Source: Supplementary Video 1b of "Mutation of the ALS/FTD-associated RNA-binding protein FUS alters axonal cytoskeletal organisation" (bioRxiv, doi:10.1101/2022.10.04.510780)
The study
The authors express GFP-tagged forms of the RNA-binding protein FUS in Xenopus laevis embryos and examine the cytoskeleton, mechanical properties and branching of retinal ganglion cell (RGC) axons. The forms are wild type, the ALS-associated mutant P525L, and 16R, an artificial mimic of the hypomethylated FUS found in FTD.

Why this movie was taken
It belongs to a set showing the tagged FUS proteins in live cultured RGC axons; by the caption's lettering this one is FUS(P525L). mRNA was injected into both dorsal cells at the four-cell stage; eye primordia were dissected at stage 33-34 and cultured on poly-L-lysine and laminin, with axons grown out overnight. Single greyscale panel; brightness is GFP-tagged FUS. No drug or cue is mentioned. The caption says one minute at one frame per second, played at 5x, but this file has about 30 frames, so the interval between them is uncertain. No clock is printed. Scale bar 5 µm.

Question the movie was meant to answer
How is FUS(P525L)-GFP distributed in a living RGC axon, and does its distribution change over the recording?

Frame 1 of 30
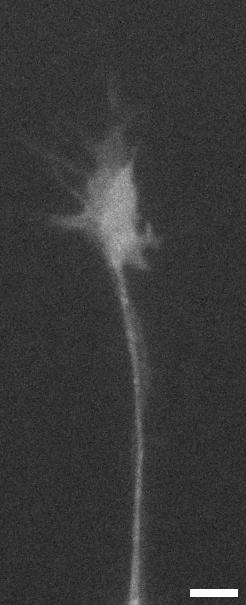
This is the tip of a retinal ganglion cell axon, a slender shaft ending in a growth cone. In growth cones generally, bundled microtubules deliver organelles and RNA-protein particles into a thick central domain, while actin builds the thin lamellipodia and filopodia that explore the laminin and pull on it. FUS normally shuttles between nucleus and cytoplasm and binds RNAs. The P525L mutation lies in its nuclear localisation signal and weakens recognition by the import receptor transportin, so more protein stays in the cytoplasm, where FUS can condense with RNA. The recording asks whether mutant FUS in the axon is spread out or gathered into granules, and whether that pattern shifts.

At the start, FUS(P525L)-GFP has reached the end of the axon and fills the growth cone almost continuously, without distinct large granules. It is brightest in the centre and wrist and fades into the leading veil and filopodia; much of that gradient probably reflects cell thickness rather than local enrichment. The shaft carries a continuous, slightly uneven signal, which could be small FUS assemblies, variations in calibre or noise. The spread veil, long filopodia and short processes near the wrist suggest an actively exploring growth cone, though one frame cannot show movement.

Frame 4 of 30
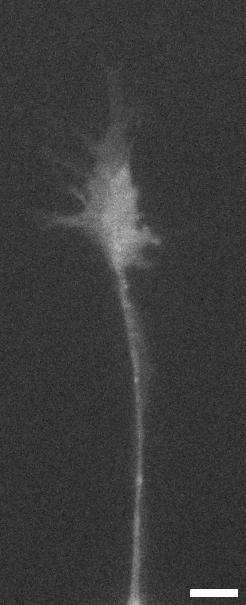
The axon probably moves some FUS(P525L) as discrete particles along the shaft while its growth cone remodels its edge. In the distal shaft, one small bright spot appears to shift about 3 µm toward the cell body over the last three frames, while another nearer the growth cone stays almost in place. That contrast makes calibre variation or noise less likely for the moving spot. Its steady, one-way steps would suit dynein-driven transport of an RNA granule, or FUS riding on an organelle, but the track is short and the frame interval uncertain.

The growth cone stays planted, with FUS(P525L) still diffuse through its centre. On one flank, a long faint filopodium gives way to a short, thicker, bent stub, probably through retraction or buckling. Near the wrist, forked processes consolidate into one pointed protrusion as the rearmost one fades. Actin turnover could drive these changes, with FUS-GFP merely filling the cytoplasm.

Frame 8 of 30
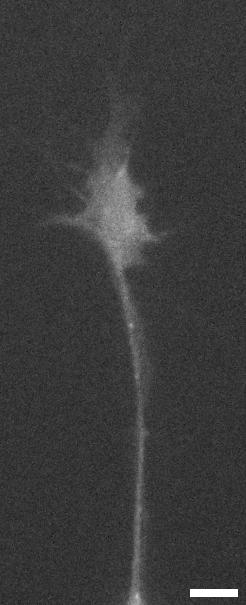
The axon now appears to carry at least two FUS(P525L) particles back toward the cell body, which strengthens the case for directed transport. The distal spot followed earlier dims as it advances roughly another 3 µm. A second spot below the wrist shifts about 2 µm the same way and ends up compact and bright. Between them, one spot stays put, so the shaft is not simply sliding. Moving particles could be RNA granules or organelle-associated FUS pulled by dynein, while the stationary one may be docked or merely a local swelling.

The growth cone reworks its edge without advancing. The protrusion near the wrist thins from a blunt stub into a slender, slightly longer filopodium, probably by actin assembly at its tip, while the process behind it withdraws. The bent stub opposite straightens, then fades. FUS(P525L) remains diffuse in the centre, which dims by about a tenth, most likely from bleaching; the leading veil dims no more than that, so there is no sign of protein leaving it.

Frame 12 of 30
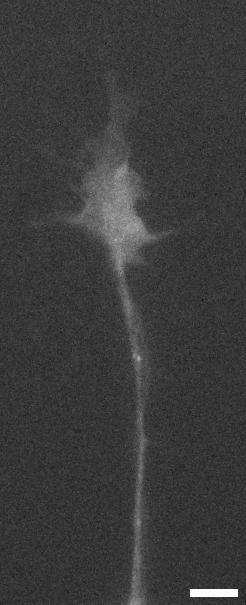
The axon keeps hauling its FUS(P525L) particle toward the cell body, which makes motor-driven transport more convincing. The compact spot below the wrist covers about 3.5 µm in four frames without reversing, in uneven steps of roughly 0.4 to 1.5 µm. At one to two seconds per frame that is about 0.4 to 0.9 µm/s, within dynein's known range, with the unevenness perhaps reflecting brief pauses. The spot that had been stationary ahead of it creeps about 1 µm toward the growth cone and meets it, so the double spot at the end is probably two particles side by side. Farther back, the distal particle followed from the start seems to pause for three frames and then advances about 1 µm. A side swelling shifts by about 1 µm during that pause and is still when the particle moves on, so the particle is not being carried by the shaft.

The growth cone stays anchored while the veil fills in between the short spikes on its flanks, probably through branched actin assembly. Both lateral filopodia lengthen slightly at most. The leading veil's signal hardly changes. FUS(P525L) remains mostly diffuse here; a faint speck at the wrist may be noise.

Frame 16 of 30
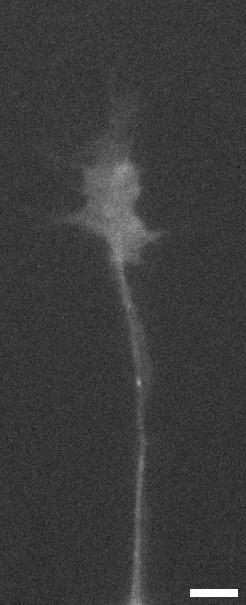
The axon keeps returning FUS(P525L) particles toward the cell body, and two can now be followed against a fixed reference. The bright one advances about 2.5 µm in four frames without reversing, with one step of roughly 1.2 µm among steps near 0.5 µm, so it is slower than before but still fits motor-driven movement with pauses. Its double form comes apart: the bright particle runs on and leaves the dimmer one about 1 µm behind on the wrist side, where it fades. That suits two particles passing each other better than one stretching or two merging. The distal particle moves about 3 µm the same way, dimming at times but still traceable at the end. The side swelling between them hardly moves, so both are transported, not carried by shaft movement.

The growth cone stays anchored while its flanks smooth from short spikes into rounded lobes, consistent with retraction or veil filling the gaps. The filopodium on one flank appears to shorten, although slight defocus may exaggerate this. FUS(P525L) stays diffuse there, with no compact granule, but the front of the thick centre becomes a broad patch slightly brighter than the middle. Thicker cytoplasm or gathered organelles could produce that.

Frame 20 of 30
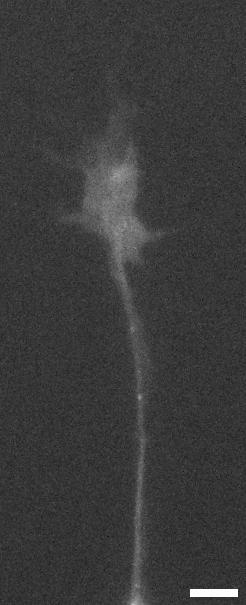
The axon is still carrying its bright FUS(P525L) particle toward the cell body, now more slowly and unevenly. It covers about 1.5 µm in four frames: it creeps at first, jumps about 0.8 µm, then slows again, while the side swelling closer to the cell body stays put. This pause-and-run pattern probably reflects a motor cargo briefly detaching, meeting an obstacle or engaging opposing motors. The distal particle keeps going while the bright one slows. It advances about another 3 µm, brightens midway and then becomes hard to separate from the thick stretch of axon it is entering. By then it has covered roughly 14 µm in 18 frames, the longest run so far. A fainter spot near the wrist shifts about 2.5 µm the same way in two frames and then stalls.

The growth cone remains anchored and keeps exploring: the filopodium on one side near the wrist thins and lengthens by about 1 µm, and a narrow spike appears at the front of the thick centre, probably through actin assembly. The broad FUS(P525L)-rich patch persists at the front of the centre, settling slightly rearward. Its diffuse edge suggests thicker cytoplasm or clustered organelles rather than a single granule.

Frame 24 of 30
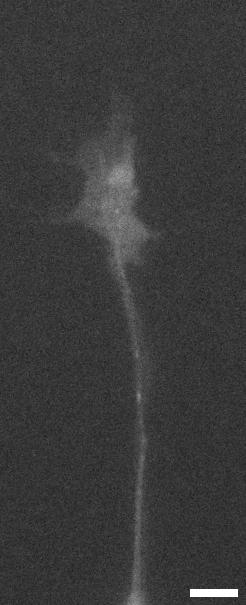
The axon now holds its bright FUS(P525L) particle in place while a second particle approaches it from the wrist. The bright one, previously slow and uneven, makes no net progress relative to the side swelling; its small wobble is no larger than the shaft's own jitter. The follower barely moves at first, then travels about 2.5 µm toward the cell body, narrowing the gap from roughly 7 to 4.5 µm. This supports the fainter spot suspected earlier as real cargo. One particle running while its neighbour stalls shows that each is controlled separately, perhaps through its own motors or a local tether or obstacle, and argues against bulk flow.

The growth cone stays anchored. On one flank, the filopodium's base broadens into a triangular web, probably as branched actin fills in beside its bundle, while the opposite filopodium shortens. The FUS(P525L)-rich patch at the front becomes more sharply bounded, but local thickening or focus could explain that without condensation.

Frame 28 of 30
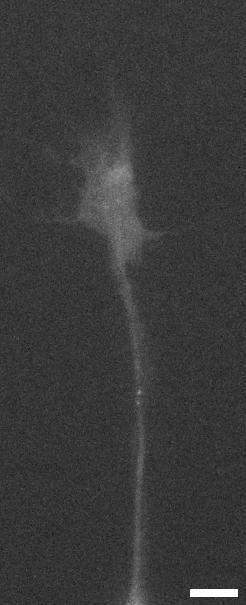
The axon now brings its second FUS(P525L) cargo to a halt too. The follower advances another 1.3 µm or so toward the cell body in the first two or three frames, then stands still about 2.5 µm behind the stalled bright particle, faint but traceable. The two have not joined. The bright spot shifts about 0.3 µm toward the growth cone, and a dimmer spot flickers about 1 µm from it on the cell-body side, clearest at the end. The pair straddles the old stalling point, so the stalled cargo may have been two close particles, though one particle splitting is also possible. Opposing motors or a loose tether could explain the small backward shift, which is near the shaft's own jitter. Two cargoes stopping a few micrometres apart hints at a local feature that holds them, such as a docked organelle or a change in the microtubules.

The anchored growth cone draws in its flanks while its filopodia persist. The triangular web recedes, leaving a thin process, while the opposite filopodium lengthens and shortens by about half a micrometre from frame to frame as the lobe at its base narrows. Veil actin is probably retracting around stiffer bundles. The front FUS(P525L) patch loses its sharp edge but spreads and stays about 1.3 times as bright as the middle of the centre, which suits thicker cytoplasm or gathered organelles better than one granule.

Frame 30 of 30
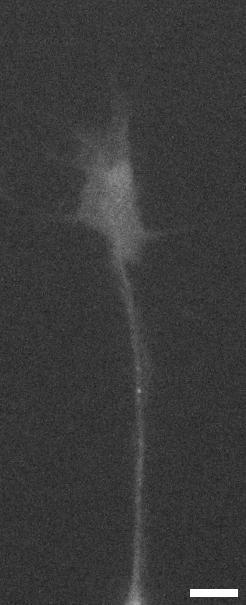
The axon ends the recording with its main FUS(P525L) particle still stalled. The bright spot shifts about 0.4 µm toward the growth cone and then partly back, as expected of jitter around a tether or obstacle. Its dim partner on the cell-body side fades almost into the shaft, so whether it merged, left focus or was a brief fluctuation remains open. The follower keeps its own station a little over 2 µm behind on the wrist side, so both cargoes are held within the same short stretch of axon.

The growth cone remains anchored. One wrist filopodium shortens or fades while its opposite persists. The front FUS(P525L) patch blurs into its surroundings but is still the brightest part of the growth cone. The balance has therefore shifted since the start, when the middle and wrist were as bright as the front. The patch is several micrometres square with soft edges, so thickening or gathered organelles explain it more easily than a single condensate, and a focus change could contribute.

Overall, FUS(P525L) is mostly diffuse in this axon, with a few particles that moved toward the cell body, probably by dynein, two of which stalled. Without a wild-type comparison, this movie cannot attribute that behaviour to the mutation.

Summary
The axon holds most of its FUS(P525L)-GFP in diffuse form through the shaft and growth cone, and moves a small part as discrete particles. Times are given as frames because the interval is uncertain. Three particles travel toward the cell body. The first runs about 14 µm along the shaft between frames 2 and 20, apparently pausing at frames 9–11, until it is lost in a thick stretch of axon. The second and brightest starts near the wrist, covers about 6 µm between frames 8 and 16, slows, and stalls from about frame 21. The third leaves the wrist at frame 16, rests at frames 18–20, then advances until frame 27 and stops a little over 2 µm behind the second. A nearly fixed side swelling shows that the shaft is not simply sliding, so dynein pulling along microtubules is the likeliest explanation, though no motor is labelled. Throughout, the growth cone stays anchored and remodels its veil and filopodia, probably through actin turnover. Its overall signal declines, most likely from bleaching, but unevenly: the wrist loses more than half while the front of the centre loses about a quarter and the veil almost nothing.

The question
The movie answers this partly. FUS(P525L) is mainly diffuse: at first it is strongest in the growth cone centre and wrist and weaker in the veil and filopodia, a gradient that cell thickness could explain. Its distribution changes in two ways. Particles in the shaft move toward the cell body, and two of them end up nearly still (frames 27–30). Within the growth cone the balance shifts forward: the front of the thick centre goes from about 1.1 to 1.7 times the wrist signal, and a broad front patch appears by frame 16 and lasts to the end. Bleaching alone should dim all regions alike, so cytoplasm or organelles probably moved forward, or thickness or focus changed. I see no lasting compact condensate in the growth cone. The movie cannot show whether the particles contain RNA or what the mutation changes, and the frame interval limits speed estimates.

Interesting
First, all three long runs went toward the cell body. One dim spot may have crept the other way, about 2 µm, as the bright particle passed it (frames 8–13). In the same type of axon, most labelled RNA granules are static or oscillate, and the moving ones show a slight bias toward the growth cone [PMC6333918]; granules of another RNA-binding protein, TIA1, travel mainly toward the cell body by dynein [PMC12706091]. In a companion axon (video 1a), one spot moves about 2 µm toward the growth cone, so direction may vary between axons. The axon might be returning FUS assemblies, or FUS might ride on retrograde endosomes. Kymographs from many axons, labelled RNA or endosomes, and dynein inhibition would test this.

Second, two particles stalled within about 3 µm of each other, in or next to a stretch where the shaft carries a faint lateral flange throughout the movie, and another spot had sat in the same stretch during frames 1–8. A local obstacle, tether or docking site could hold them there. RNA-bearing late endosomes in these axons often pause on mitochondria [PMC6333918], which would be one candidate. The stalls are clear; their cause is a guess. Imaging microtubules, actin and mitochondria together with FUS would show whether cargoes stop there repeatedly.

Third, the FUS-rich patch at the front of the centre grew relative to the rest and persisted. It could be thickening, clustered organelles or, less likely, condensation; my confidence in the cause is low. A co-expressed cytoplasmic filler, imaged as a ratio through a z-stack, would separate these, and photobleaching recovery would test protein mobility.

